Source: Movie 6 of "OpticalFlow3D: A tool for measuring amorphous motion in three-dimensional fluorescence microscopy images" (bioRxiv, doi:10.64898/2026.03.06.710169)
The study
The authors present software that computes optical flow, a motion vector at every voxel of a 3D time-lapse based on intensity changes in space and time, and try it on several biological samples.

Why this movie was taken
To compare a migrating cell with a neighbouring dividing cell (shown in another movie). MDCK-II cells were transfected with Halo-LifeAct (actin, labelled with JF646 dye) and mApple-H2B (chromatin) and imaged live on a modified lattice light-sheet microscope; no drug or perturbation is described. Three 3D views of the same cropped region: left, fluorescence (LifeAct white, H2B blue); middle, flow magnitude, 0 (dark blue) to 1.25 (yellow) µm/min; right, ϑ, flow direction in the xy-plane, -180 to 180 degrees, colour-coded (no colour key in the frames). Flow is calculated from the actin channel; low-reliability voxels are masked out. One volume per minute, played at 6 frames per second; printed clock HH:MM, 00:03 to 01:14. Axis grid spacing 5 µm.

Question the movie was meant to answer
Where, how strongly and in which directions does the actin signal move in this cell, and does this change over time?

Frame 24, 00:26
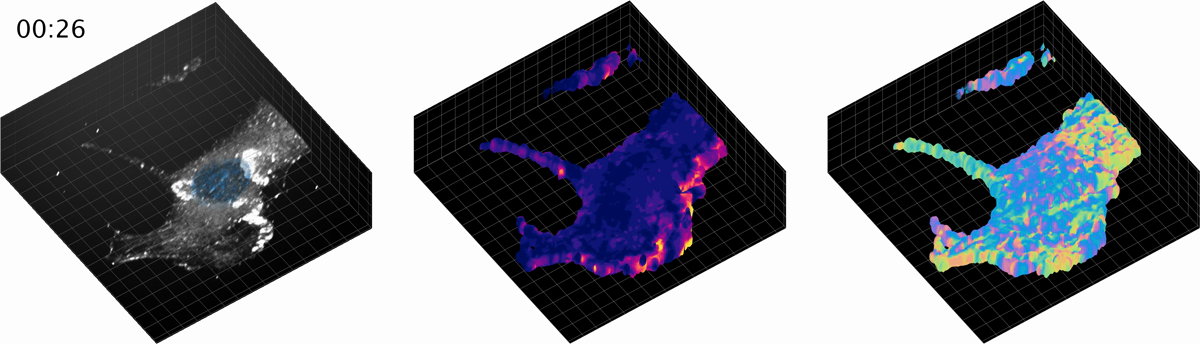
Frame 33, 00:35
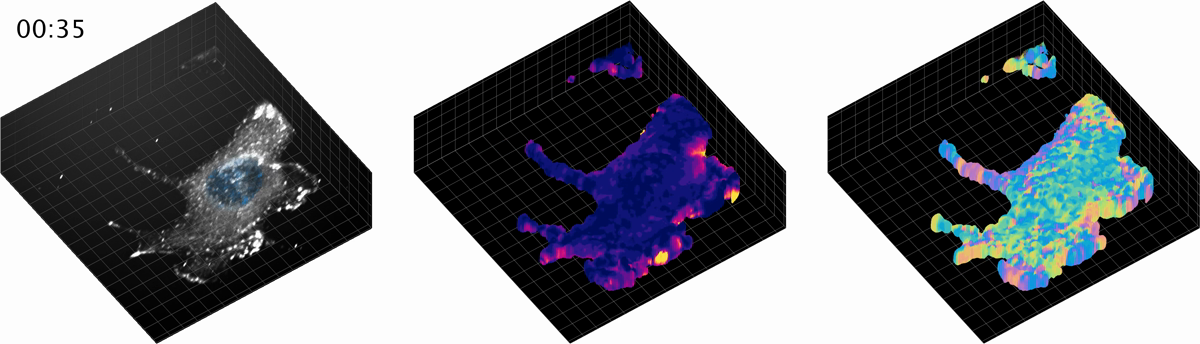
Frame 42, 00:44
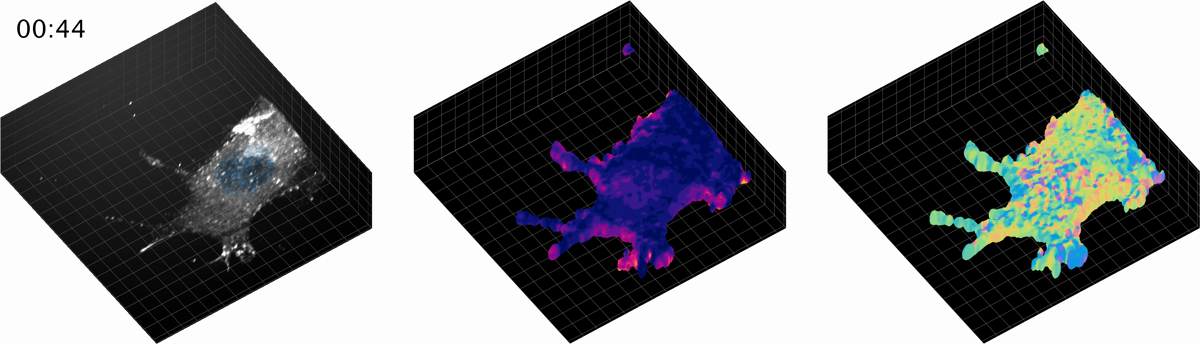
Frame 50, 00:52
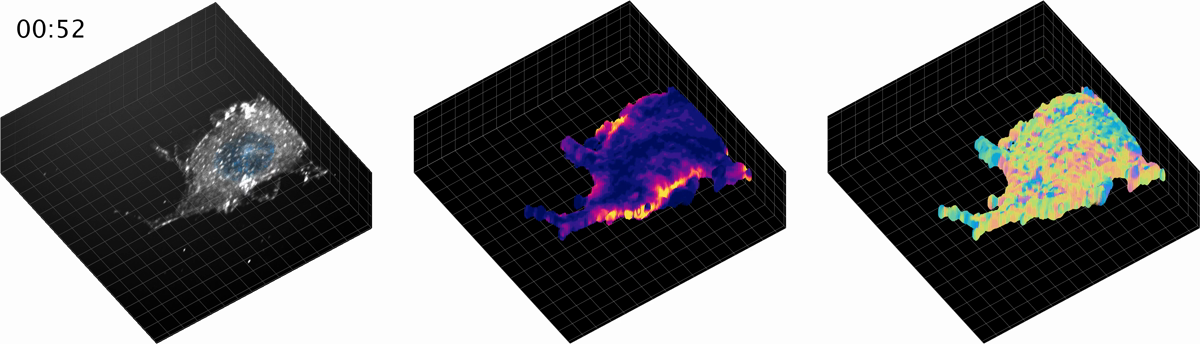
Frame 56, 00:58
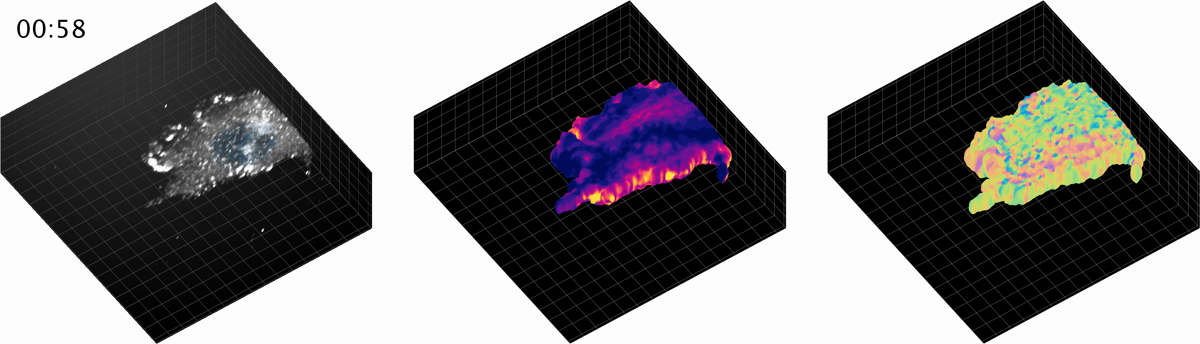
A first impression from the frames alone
LifeAct-rich bands or patches recur about every 8 to 11 minutes, many starting beside the nucleus. Seen: bright LifeAct accumulations arise near 00:25, 00:36, 00:46, 00:55 and 01:03, with quieter intervals between. The first three start next to or over the nucleus before moving outward; the later two are patches nearer the flank and front. Established: excitable Arp2/3 networks and dorsal ruffles can recur with a refractory time of minutes. Inference: this cell may have a roughly 10-minute actin cycle that launches successive ruffles, so its protrusions would be paced rather than random. Caution: there are only five events, picked by eye, and earlier bright episodes (about 00:05 and 00:19) do not fit the spacing well.

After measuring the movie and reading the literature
Actin ruffles recur but are not clocked
In one migrating kidney cell bright actin ruffles reappear near the nucleus several times, but a test able to detect a fairly regular 10-minute beat finds none, and the main bands of two of the five listed episodes had swept in from the cell margin.

First, what is missing or negative: a pacing claim needs a period test, more cells and an Arp2/3 or PI3K perturbation. The period test came out against it; the others cannot be run on this movie. Everything below concerns one cell in one rendered projection.

The migrating MDCK-II cell throws up bright LifeAct ruffles throughout. The first reader listed five episodes 8 to 11 minutes apart, three starting beside the nucleus, and suggested a roughly 10-minute actin cycle.

The episodes are partly real. Counting bright pixels round the tracked nucleus gives a near-empty shell at 00:18-00:23, peaks at 00:29 and 00:38, a weak rise near 00:44, and one broad bright phase from 00:51 to about 01:03. So two of five events are clear, one is weak (found in 2 of 9 settings), and two are not separable.

The clock is not supported. Over the whole movie there is no 8-11 minute autocorrelation peak beyond correlated noise (p 0.19-0.95). In a window chosen to hold the events it reaches 0.10-0.27 (p 0.05-0.25, uncorrected). The same pipeline finds synthetic 10-minute events in 82-100% of runs when jitter is 2 minutes or less, but only 37% at 3 minutes. A tight beat is therefore unlikely; a loose one is not excluded.

A perinuclear start holds for one of three episodes (00:46). At 00:25 a small patch does arise beside the nucleus, but the main band is a ring ruffle from the right margin, and the 00:36 band joins an edge ruffle. Oblique projection may also place tall ruffles over the nucleus (inference).

The bands travel. By eye most streaks in angular kymographs run counter-clockwise at 18-52 minutes, and the inner shell shows that bias (shuffle p 0.002 or less), but the outer band alone does not. An objective count finds only two sustained sweeps, at about 15-29 and 31-40 minutes, with some clockwise and many static patches. A single orbiting wave is not shown.

Movie 5, the one usable comparison, has a corner neighbour with intermittent bright episodes and no 10-minute peak. Movies 3 and 4 are too short.

The source paper describes no recurrence; Fig. 5E has low bumps near 28, 37 and 47 minutes, while its legend says no peaks. Fig. S2 concerns frame rate on a rounded cell. Periodic, spiral and nucleus-circling dorsal ruffles are published in fibroblasts. What is left is an ordinary example in one epithelial cell, its mechanism untested.

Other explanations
1) Cell-wide 8-11 min pacemaker launching ruffles. For: peaks near 28 and 38 and a weak one near 45 min; bumps at 28 and 37 min in the paper's Fig. 5E; weak post-hoc autocorrelation. Against: null whole-movie test with a working positive control; the 00:05-00:13 burst and 00:13-00:23 margin ruffles off the beat; 2 of 5 events not separable. About 8%, and only if loose.
2) One wave going once round the cell in about 27-32 min, counted as several events. For: same-sense streaks by eye; inner-shell counter-clockwise bias 1.06-1.42 at 18-52 min, frame-shuffle p 0.002 or less. Against: the objective count finds only 1-2 counter-clockwise and 0-1 clockwise streaks per band and threshold, the rest near-static; outer band alone not significant (p 0.10-0.15); gaps at 31-33 and 40-46 min; the 46 min patch arises de novo. About 7%.
3) Interphase actin cycling on mitochondria (14 min): rings and arcs reach the margin; no mitochondrial label. About 3%.
4) Rendering, saturation or projection artefact as the whole cause: shapes move coherently for many frames. About 2%; projection can still misplace a tall ruffle over the nucleus.

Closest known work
Nearest opened: PMC4289068 (passages). Circular dorsal ruffles on fibroblasts recur periodically (recovery as short as 1 min), spiral (5-10 min per turn) and travel laterally between nucleus and edge on disk-shaped cells (6 min period in one example), there without growth factor. Same: recurring arcs, motion round the nucleus. Differs: fibroblasts, many more cycles, waves usually avoid the nucleus.
PMC5902610 (passages): RAB35-induced recurrent travelling ruffles in MEFs, about 20 min. Same kind; differs in induction and period.
PMC11076292 (passages) and PMC5056443 (abstract only): interphase actin cycling on mitochondria, 14 min; different structure.
PMC5481797, PMC6705860, PMC8042924 (abstracts only).
Left as new: only an example in one MDCK-II cell, without a demonstrated period or mechanism; my searches did not find an MDCK report, which is not proof of absence.

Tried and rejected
Whole-cell and peripheral bright pixels, cell area, cell median, yellow-flow fraction: no 8-11 min peak (the peripheral count instead has a 13-15 min bump in the trimmed windows, not tested for significance). Perinuclear count at nine settings, three windows: weak only in the post-hoc window. Digitised Fig. 5E and Movie 5 neighbour: none. Single circulating wave: eye reading and inner shuffle test for, outer band and streak count against; the 25-30 min inner streak changes slope with threshold (7.5, 1.6, -5.4 deg/min), and an inner streak from about 50-66 min goes clockwise at 2 of 3 thresholds. Not possible here: inhibitors, raw volumes, more cells.

